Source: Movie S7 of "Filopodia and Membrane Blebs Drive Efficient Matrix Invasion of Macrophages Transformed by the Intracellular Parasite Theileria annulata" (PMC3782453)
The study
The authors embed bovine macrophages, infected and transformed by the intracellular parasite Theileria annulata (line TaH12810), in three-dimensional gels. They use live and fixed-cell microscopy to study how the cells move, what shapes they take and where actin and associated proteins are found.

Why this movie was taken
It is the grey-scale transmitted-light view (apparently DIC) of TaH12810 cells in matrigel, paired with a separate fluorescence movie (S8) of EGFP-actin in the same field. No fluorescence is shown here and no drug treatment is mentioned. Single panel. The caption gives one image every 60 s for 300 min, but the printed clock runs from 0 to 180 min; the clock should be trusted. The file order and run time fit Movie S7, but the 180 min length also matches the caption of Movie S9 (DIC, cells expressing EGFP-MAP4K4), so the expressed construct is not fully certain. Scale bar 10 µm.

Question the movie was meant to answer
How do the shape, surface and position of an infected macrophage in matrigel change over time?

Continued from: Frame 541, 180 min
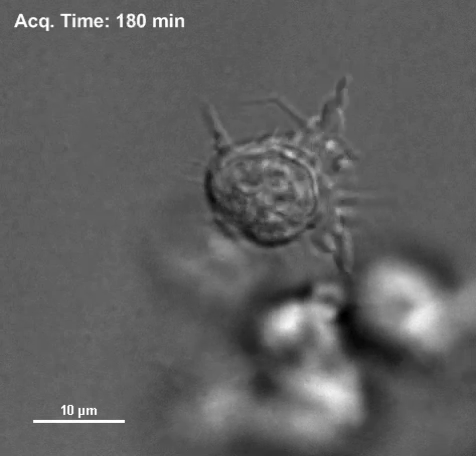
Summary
A *Theileria*-transformed macrophage in matrigel keeps remodelling its surface but moves slowly. Fingers rich in EGFP-actin in the paired fluorescence movie probe the gel, while contraction probably raises blebs and draws in the rear. Until 33 min the oval body blebs, with bulges rising and retracting within about a minute (clearest at 27–28 min), and keeps an actin-rich tuft at one pole. By 34–36 min the large blebs are gone and the tuft's base swells into a lobe about 7 µm across by 50 min. A round, actin-poor body appears beside the junction by 79 min and grows within the lobe. From 90 min the lobe grows branching arms that usually last only minutes, around a granular core that widens by 135 min. The old rounded body meanwhile shrinks throughout, from nearly 12 µm in mean diameter at 50 min to about 10 at 122 and 9 at 141 min, and is gone by 163 min, probably because its contents pass into the lobe.

Comparing the first and last frames corrects my view that the body stayed put. Its rear crept forward about 7 µm by 100 min and then paused until about 141 min. The main cell mass ends about 11–12 µm from its start, if it is one cell throughout. In the last 20 min the cell gathers its actin along the neighbour-facing side.

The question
The movie answers this largely. Surface change is clear: the cell goes from a bleb-bearing oval with a tuft (0 min), through a pear shape with side strands (19 min) and a rounded body with a fingered lobe (57 min), to a broad, many-armed lobe beside that body (122 min) and one rounded core with arms (180 min). The main mass is displaced toward the tuft side, averaging about 0.07 µm/min, through slow rear creep and a gradual transfer of the body that finishes quickly. The lobe's growth out of the actin-rich tuft, and the body's shrinking as the core grows, favour one cell. A second, overlapping cell, engulfment or loss from focus is less likely but not excluded. One cell cannot establish mechanism, adhesion or typical behaviour.

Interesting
1. The cell stops large-scale blebbing on its body just as its lobe appears (33–36 min). The lobe may relieve pressure, or contractility may fall. The timing is fairly clear, the link speculative; the lobe itself blebs at 116–119 min. Imaging myosin light chain, with ROCK or myosin inhibition, would test it.

2. Several arms begin as thin fingers, then thicken and swell (117–122 and 176–180 min). Actin bundles may open paths that cytoplasm later fills. I am moderately confident of the sequence, though focus changes could exaggerate it. Fast 3D imaging of actin with a cytosolic dye, plus Arp2/3 or formin inhibition, would help.

3. The cell mass apparently passes through a narrow junction into the lobe over about two hours, a large actin-poor body entering first (79–98 min) and the rear disappearing last (141–163 min). If that body is the nucleus, with or without the schizont, its passage may be the slow step, as in other cells passing narrow gaps (PMC6627020). Confidence is moderate for the transfer and low for the body's identity. Labelling membrane, host nucleus and schizont in 3D would decide it, and gels of different pore size would test confinement.

